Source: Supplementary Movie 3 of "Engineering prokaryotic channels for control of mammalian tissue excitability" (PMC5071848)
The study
The authors use lentiviruses to express small bacterial sodium channels (BacNav), the potassium channel Kir2.1 and connexin-43 in human fibroblasts, and test the electrical behaviour of these cells alone and with heart cells.

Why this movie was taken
It compares two cultures in a flat model of interstitial fibrosis, in which neonatal rat cardiomyocytes grow in a zig-zag pattern (100 µm lines, 100 µm gaps, staggered bridges). Left, labelled "2D model of fibrotic myocardium": without engineered cells. Right, labelled "2D model + E-HDFs": with engineered human dermal fibroblasts added. Imaging is optical mapping with the voltage dye Di-4-ANEPPS (504 fibres, 750 µm resolution, 2.4 kHz, 37 °C); pacing is by line electrode at 1 Hz. Colour reports the voltage signal; the colour scale is not stated. The pacing direction and exact BacNav variant are not stated for this movie. A text card opens the film; a clock in seconds is printed later. Scale bar length not given.

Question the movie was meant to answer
How does electrical activity spread across the patterned culture with and without engineered fibroblasts?

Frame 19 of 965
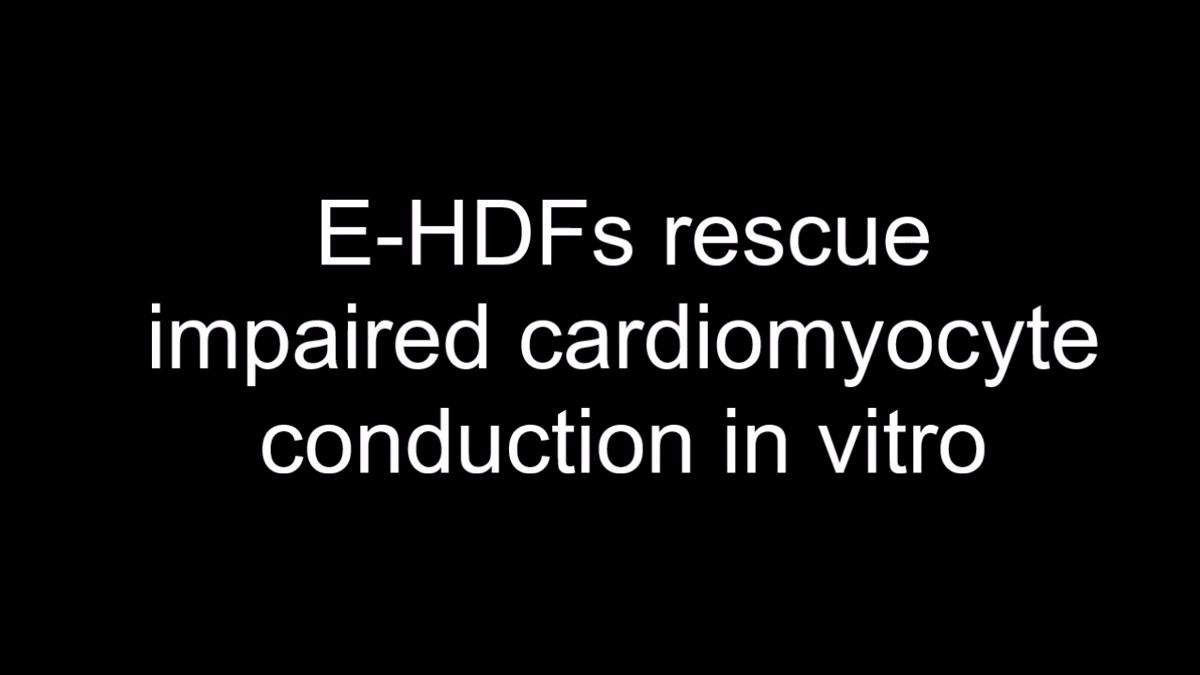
The system is a sheet of neonatal rat cardiomyocytes, which pass excitation from cell to cell. In heart muscle generally, an arriving depolarisation opens voltage-gated sodium channels, and the inward current charges the next cell through gap junctions. Here the myocytes are confined to zig-zag lines with staggered bridges, so activation must detour around 100 µm gaps, much as it winds around collagen and unexcitable fibroblasts in interstitial fibrosis. A longer path, with turns and branch points where current is diluted, should slow the overall spread.

The engineered human dermal fibroblasts carry three parts of a minimal excitable cell: BacNav for the upstroke, Kir2.1 to hold a negative resting potential and help repolarise, and connexin-43 to couple to neighbours. Added to the culture, they could act as active shortcuts between strands, whereas ordinary fibroblasts would mostly load the myocytes passively. The test is whether a 1 Hz paced wave, reported by Di-4-ANEPPS, crosses such a culture faster or more directly than the untreated one.

No tissue is visible yet: the opening card only states the authors' conclusion, that E-HDFs "rescue impaired cardiomyocyte conduction in vitro". The resting or active state of either culture is therefore unknown, and the claim remains to be tested by the recordings.

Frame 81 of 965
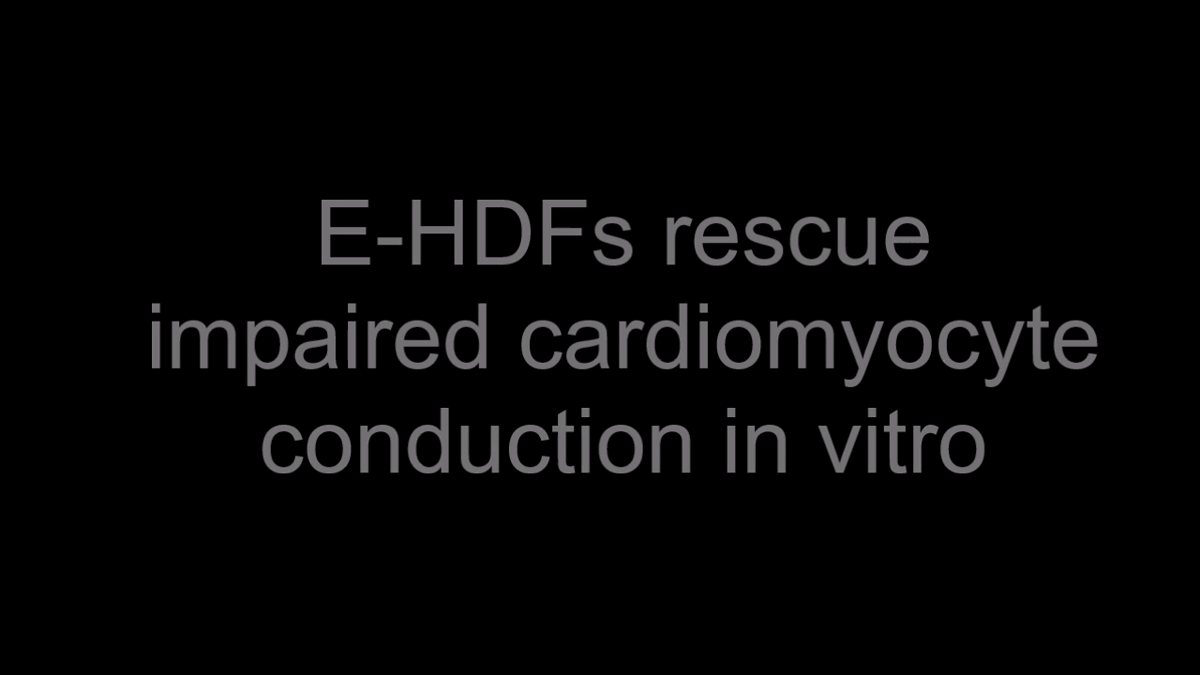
Neither culture has been shown yet, so the cardiomyocytes' electrical state is still unknown: the title card is only fading out, and its dimming carries no voltage information. The claim of rescue remains untested.

When the recordings begin, two measures will matter. One is how long the wave takes to cross each culture. The other is how smooth its front is, because at 750 µm between recording sites each fibre averages several 100 µm strands and gaps. The detour around a single gap will therefore not be resolved; it should show up only as slower overall spread, or perhaps an uneven front. If the engineered fibroblasts do conduct between strands, their culture should activate sooner at the same distance from the pacing electrode. A faster wave alone would not separate active firing driven by BacNav from simple passive coupling across the gaps through connexin-43.

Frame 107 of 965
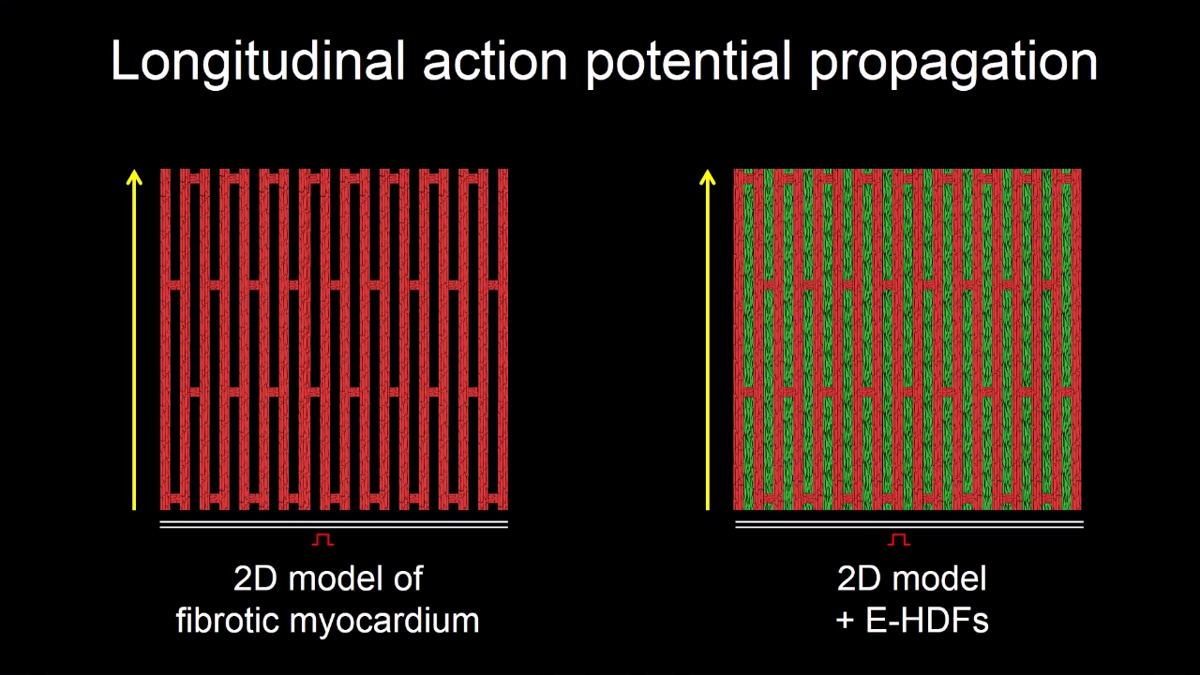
The first test sends the impulse along the cardiomyocyte strands, where the pattern should hinder it least. This is still a diagram, not a voltage recording: it shows a line electrode at one end of each culture and an arrow parallel to continuous strands. A line stimulus should start all strands almost together, so neighbours would be at similar voltages and little current should leak through the bridges. My earlier expectation of slowing by detours therefore applies to spread across the strands, not to this direction.

The engineered fibroblasts are drawn filling the gaps, flanking each strand along its whole length. Coupled through connexin-43, they could draw current from the advancing front and slow it, or, if BacNav fires them in step, supply their own inward current and largely offset that load. Similar timing in the two cultures would suggest the fibroblasts impose little net drag; rescue would probably show more clearly with transverse pacing.

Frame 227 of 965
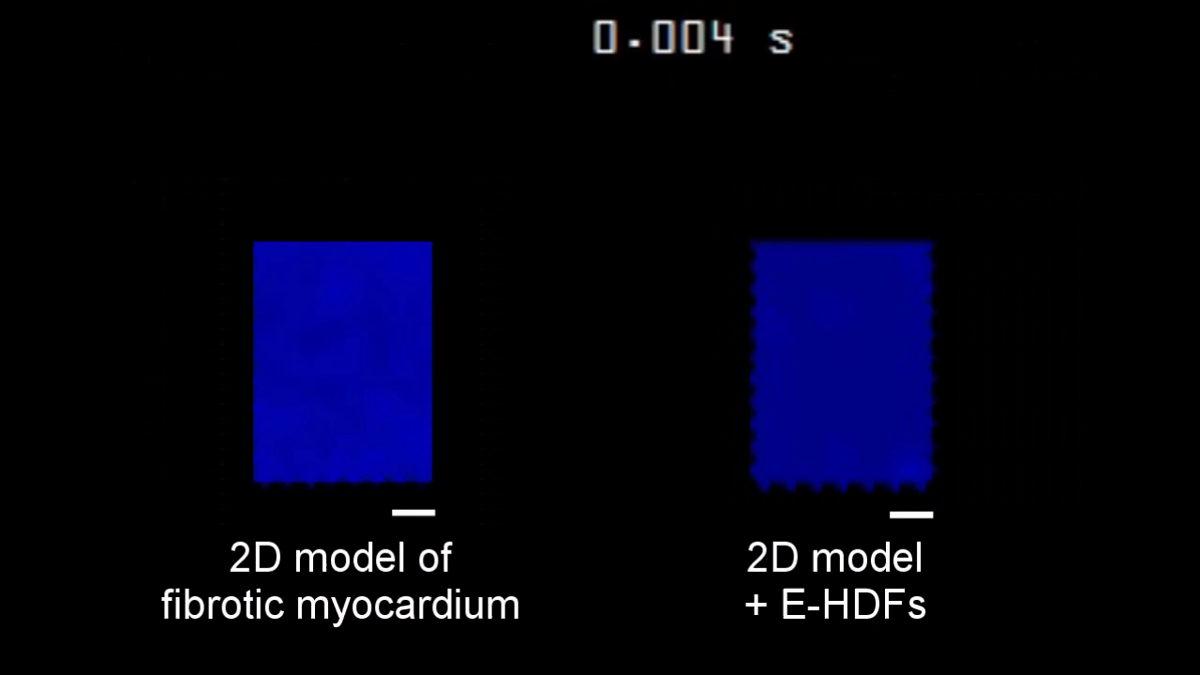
Both cultures appear electrically quiet in this first voltage recording, at 0.004 s: the Di-4-ANEPPS signal is low and nearly even across each sheet, with no activation front. A faint patch near the pacing end of the E-HDF culture is too close to the background mottling to count as excitation.

The cardiomyocytes are probably at rest between 1 Hz beats, held negative by inward-rectifier potassium current, with their sodium channels recovered and available. In other co-cultures, ordinary fibroblasts can depolarise coupled myocytes, inactivating sodium channels or provoking spontaneous firing. No ectopic focus is visible here, which is compatible with Kir2.1 keeping the engineered fibroblasts polarised, but one quiet moment cannot establish that.

The untreated culture's slightly higher signal need not mean a less negative resting potential, because the dye reports relative changes and the scale is unstated. Whether the clock's zero marks the stimulus is also unstated, so crossing time should be measured from the first activation in each culture.

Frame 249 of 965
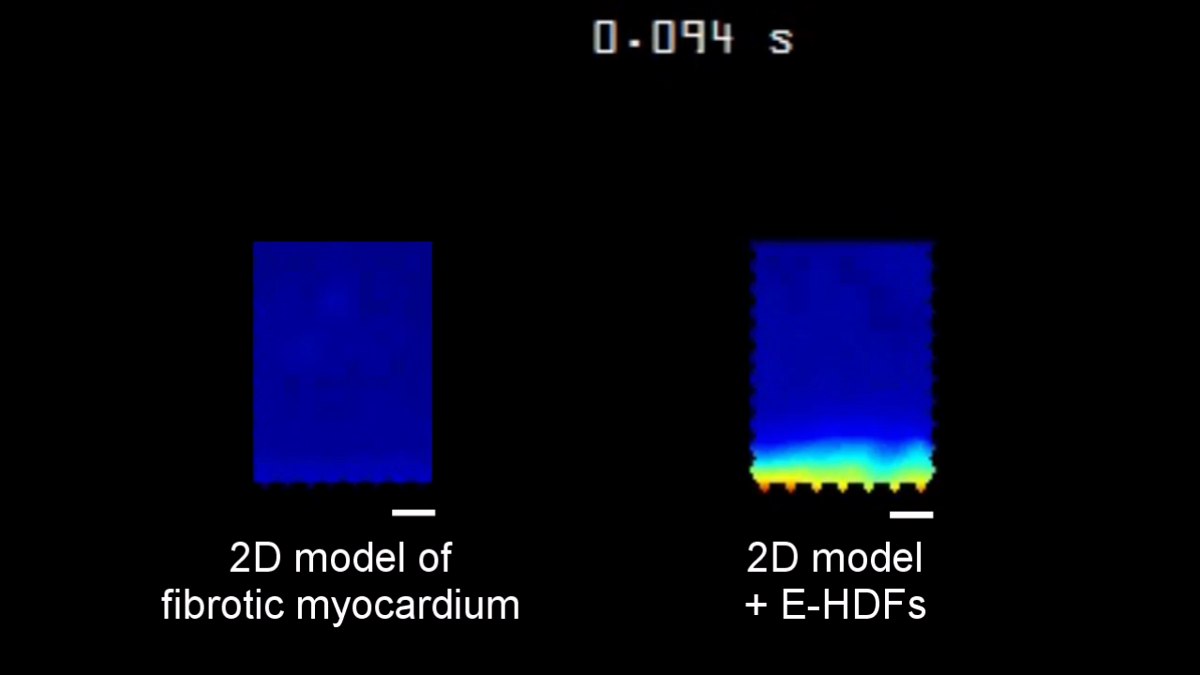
The line stimulus has captured the E-HDF culture. Its cells along the pacing edge were still at rest at 0.078 s but are depolarising across the full width by 0.094 s, and the Di-4-ANEPPS signal falls steeply ahead of them to resting levels. In cardiomyocytes this upstroke comes from regenerative sodium entry, with current through gap junctions charging the quiescent cells ahead. The front is nearly straight, as expected when a line electrode starts parallel strands together, with only a slight lag near one side. At this resolution, myocyte and fibroblast signals are pooled, so BacNav firing cannot be separated from passive depolarisation.

The untreated culture is still essentially at rest, with at most a faint rise along its pacing edge that could be the foot of its own upstroke. Its later onset is not yet evidence of slower conduction: stimulus strength, capture latency, electrode distance or alignment of the two recordings could each shift it. The comparison needs each wave's travel time from its own onset.

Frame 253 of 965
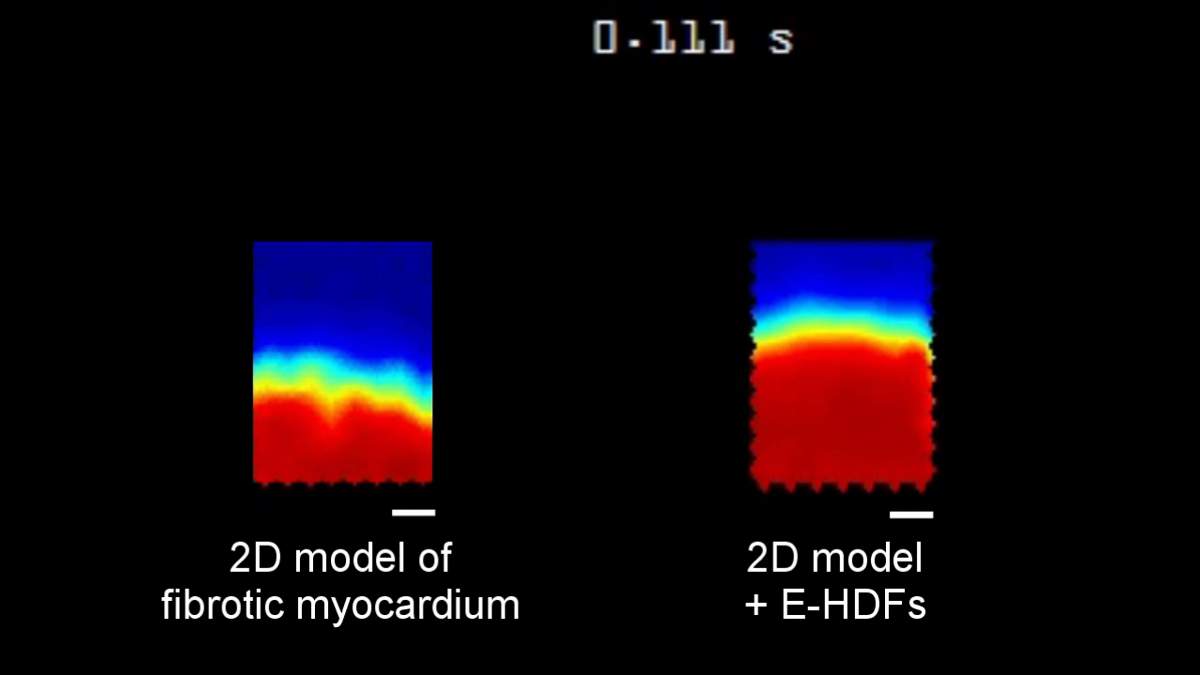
The line stimulus has now captured the untreated culture too, and both sheets conduct along their strands at similar speed. The untreated cardiomyocytes follow the E-HDF culture by about 6 ms at every distance from the electrode. From 0.102 to 0.111 s, each front covers roughly 30% of its sheet, so the E-HDF lead mostly reflects earlier onset. With so few time points, a modest difference in velocity could be missed.

This supports little net drag from the engineered fibroblasts, perhaps because BacNav current offsets their electrical load, though weak coupling would look similar.

The untreated front is ragged, with a local notch and a trailing side. The E-HDF front is smoother but bowed, lagging at one margin. Lateral coupling through the filled gaps might even out neighbouring strands, but culture variation could also do this. Cells behind both fronts stay depolarised, consistent with the cardiomyocyte plateau sustained by calcium current; neither sheet is repolarising yet.

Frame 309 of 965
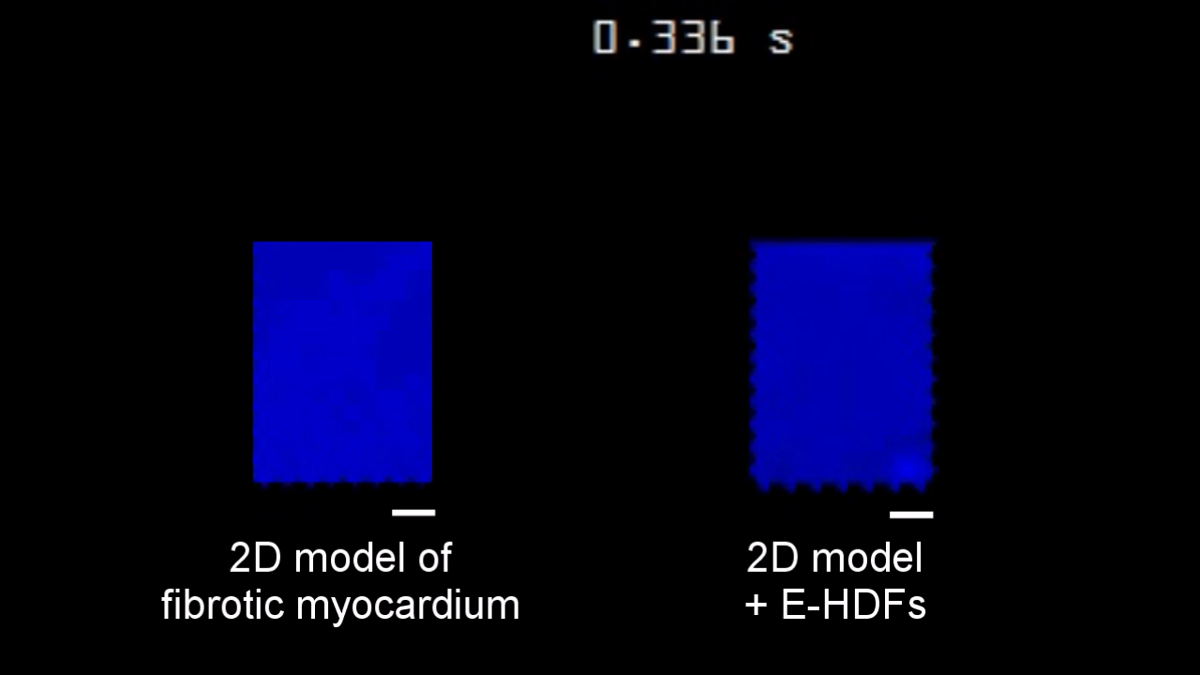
Both sheets complete one action potential and return to rest without a second wave. Every region is depolarised by 0.143 s, so neither culture shows conduction block along the strands. Repolarisation then starts at the pacing edge and follows the activation order, as expected when cells have similar action potential durations; at half height these last about 0.13 s in both cultures.

The E-HDF culture leaves its plateau first: cells near its pacing edge are well into decline at 0.192 s, and the untreated ones reach a similar level nearly 30 ms later. That exceeds the roughly 6 ms head start, suggesting a shorter plateau. Coupled fibroblasts that repolarise sooner, helped by Kir2.1, could draw charge from the myocytes, but pooled fibroblast signal or culture variation could look the same. The gap narrows later in the decline, to about 10 ms, and both sheets are near baseline by 0.307 s.

A small spot at one pacing-edge corner of the E-HDF culture lags in recovery, but nothing spreads from it, so it is not acting as an ectopic focus.

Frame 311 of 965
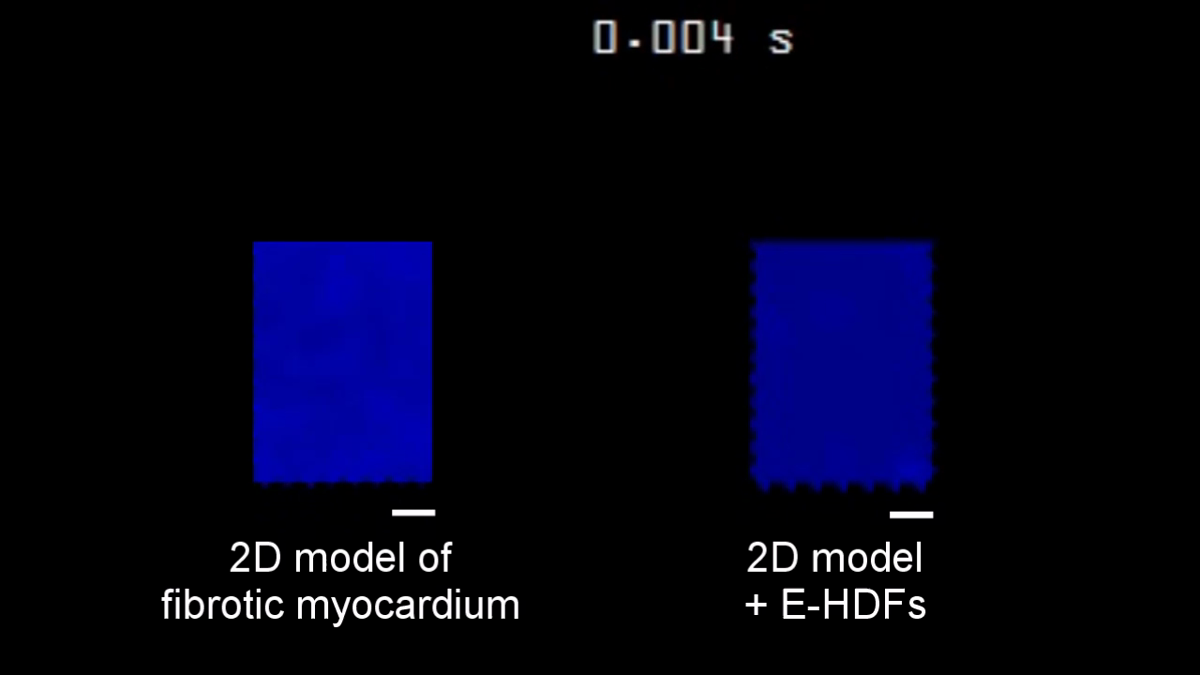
Both cultures are again at the pre-stimulus resting state, but the cells did not get there within this interval: the clock jumps from 0.336 s back to 0.004 s, and both sheets match their first 0.004 s view down to the faint mottling. This is very probably a replay of the same beat. If so, the next wave will not be independent evidence that conduction repeats from beat to beat. At 1 Hz, most of diastole is left out.

The jump does allow a comparison of late recovery with rest. In both cultures the Di-4-ANEPPS signal is slightly lower at 0.004 s than at 0.336 s, more so with E-HDFs, so cells may still have been finishing the last slow phase of repolarisation, in which inward-rectifier potassium current normally dominates. Baseline drift or dye bleaching could also leave such an offset.

The pacing-edge corner spot I described as lagging in recovery is also faintly present before the stimulus. From this view alone it could be unusually slow local recovery or an offset in the optical signal.

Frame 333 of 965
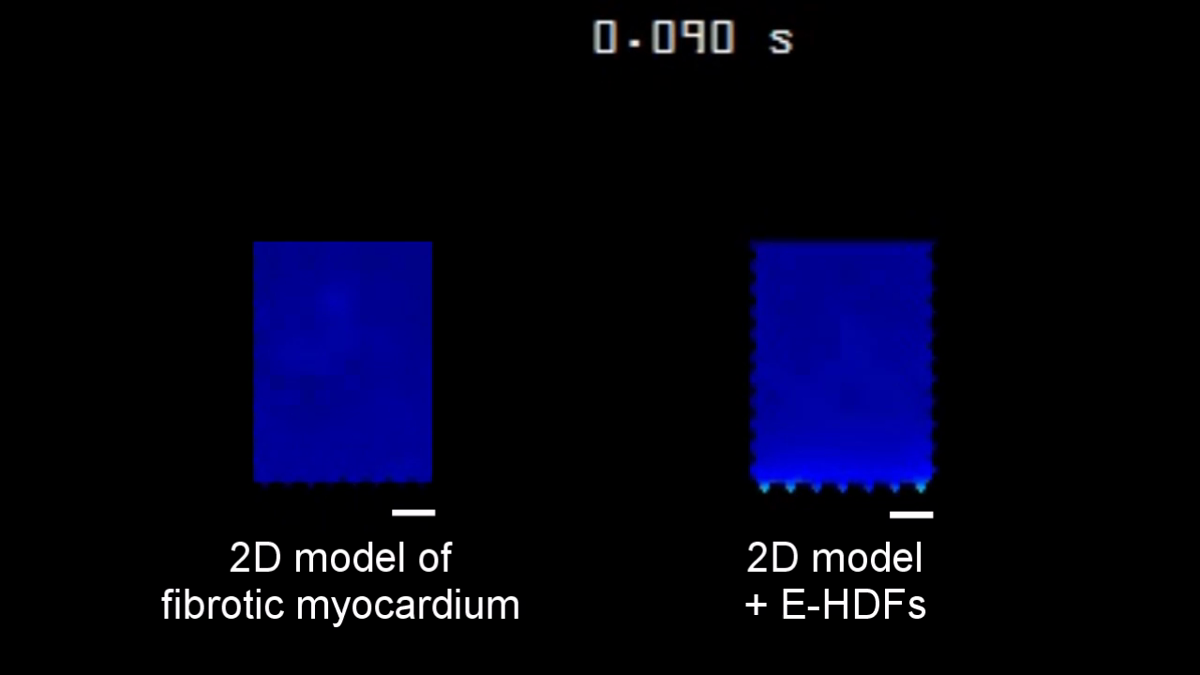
The E-HDF culture's pacing-edge cells have just left rest, and this earlier view shows the beginning of capture. They are quiet through 0.074 s, but by 0.090 s Di-4-ANEPPS reports depolarisation along the whole edge, strongest at the outermost sites and grading down to near rest within roughly the first fifth of the sheet. The near-simultaneous onset fits direct excitation by the line electrode. The gradient is probably the foot of the wave, with sodium current at the edge charging the cells ahead through gap junctions, although interpolation between 750 µm sites would also smooth it. The timing matches the first showing, supporting a replay rather than a second beat.

The untreated cardiomyocytes remain at rest; their faint mottling comes and goes without spreading, so it is not spontaneous firing.

The E-HDF corner spot, faint at 0.004 s, is gone by 0.041 s, so it is not a fixed offset; signal drift or slow local recovery is likelier.

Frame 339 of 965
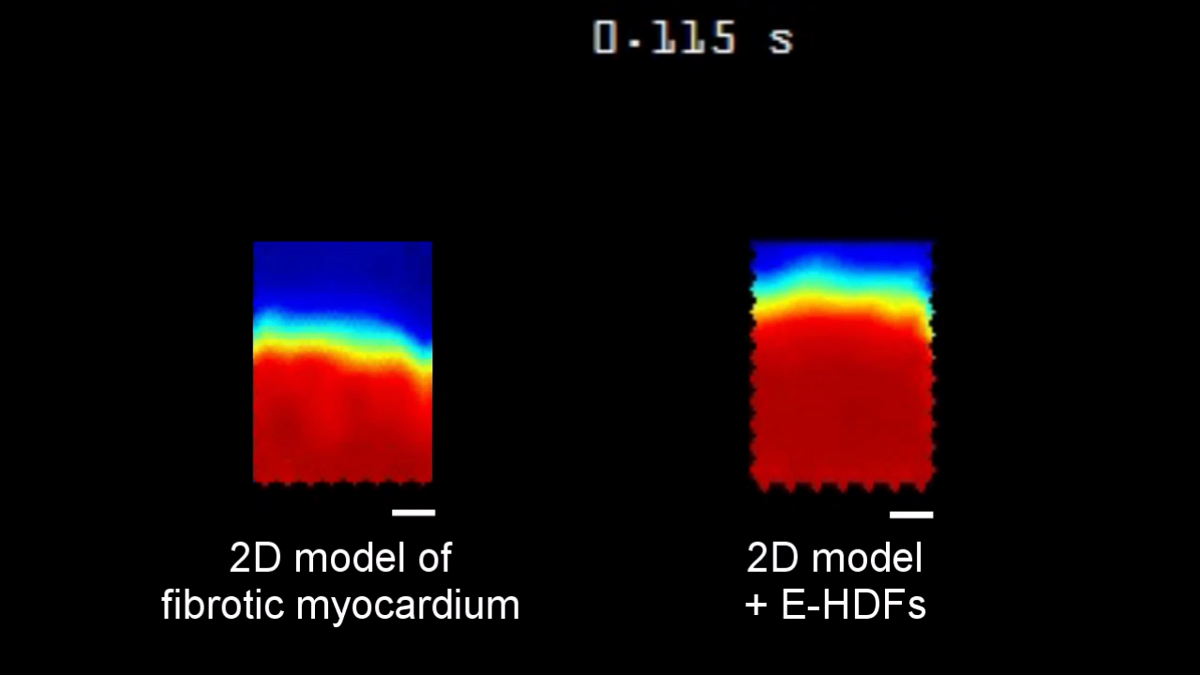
Both sheets are again conducting without block along their strands, with sodium current at each front probably recruiting resting cells ahead through gap junctions. The E-HDF culture fires first, and the untreated cardiomyocytes follow about 6 ms later, as in the earlier showing.

From 0.106 to 0.115 s the untreated front advances roughly a third of its sheet and the E-HDF front slightly over a quarter. If real, this would make the E-HDF culture a little slower in this direction, as expected if its fibroblasts draw some current from the myocytes without fully offsetting it. With steps this coarse, equal speeds remain possible.

The untreated front's central notch largely smooths out by 0.115 s, probably because leading strands feed lagging ones through the bridges. This weakens my suggestion that lateral coupling through filled gaps explains the smoother E-HDF front. The delayed E-HDF margin also depolarises behind the front, so conduction there is late, not blocked.

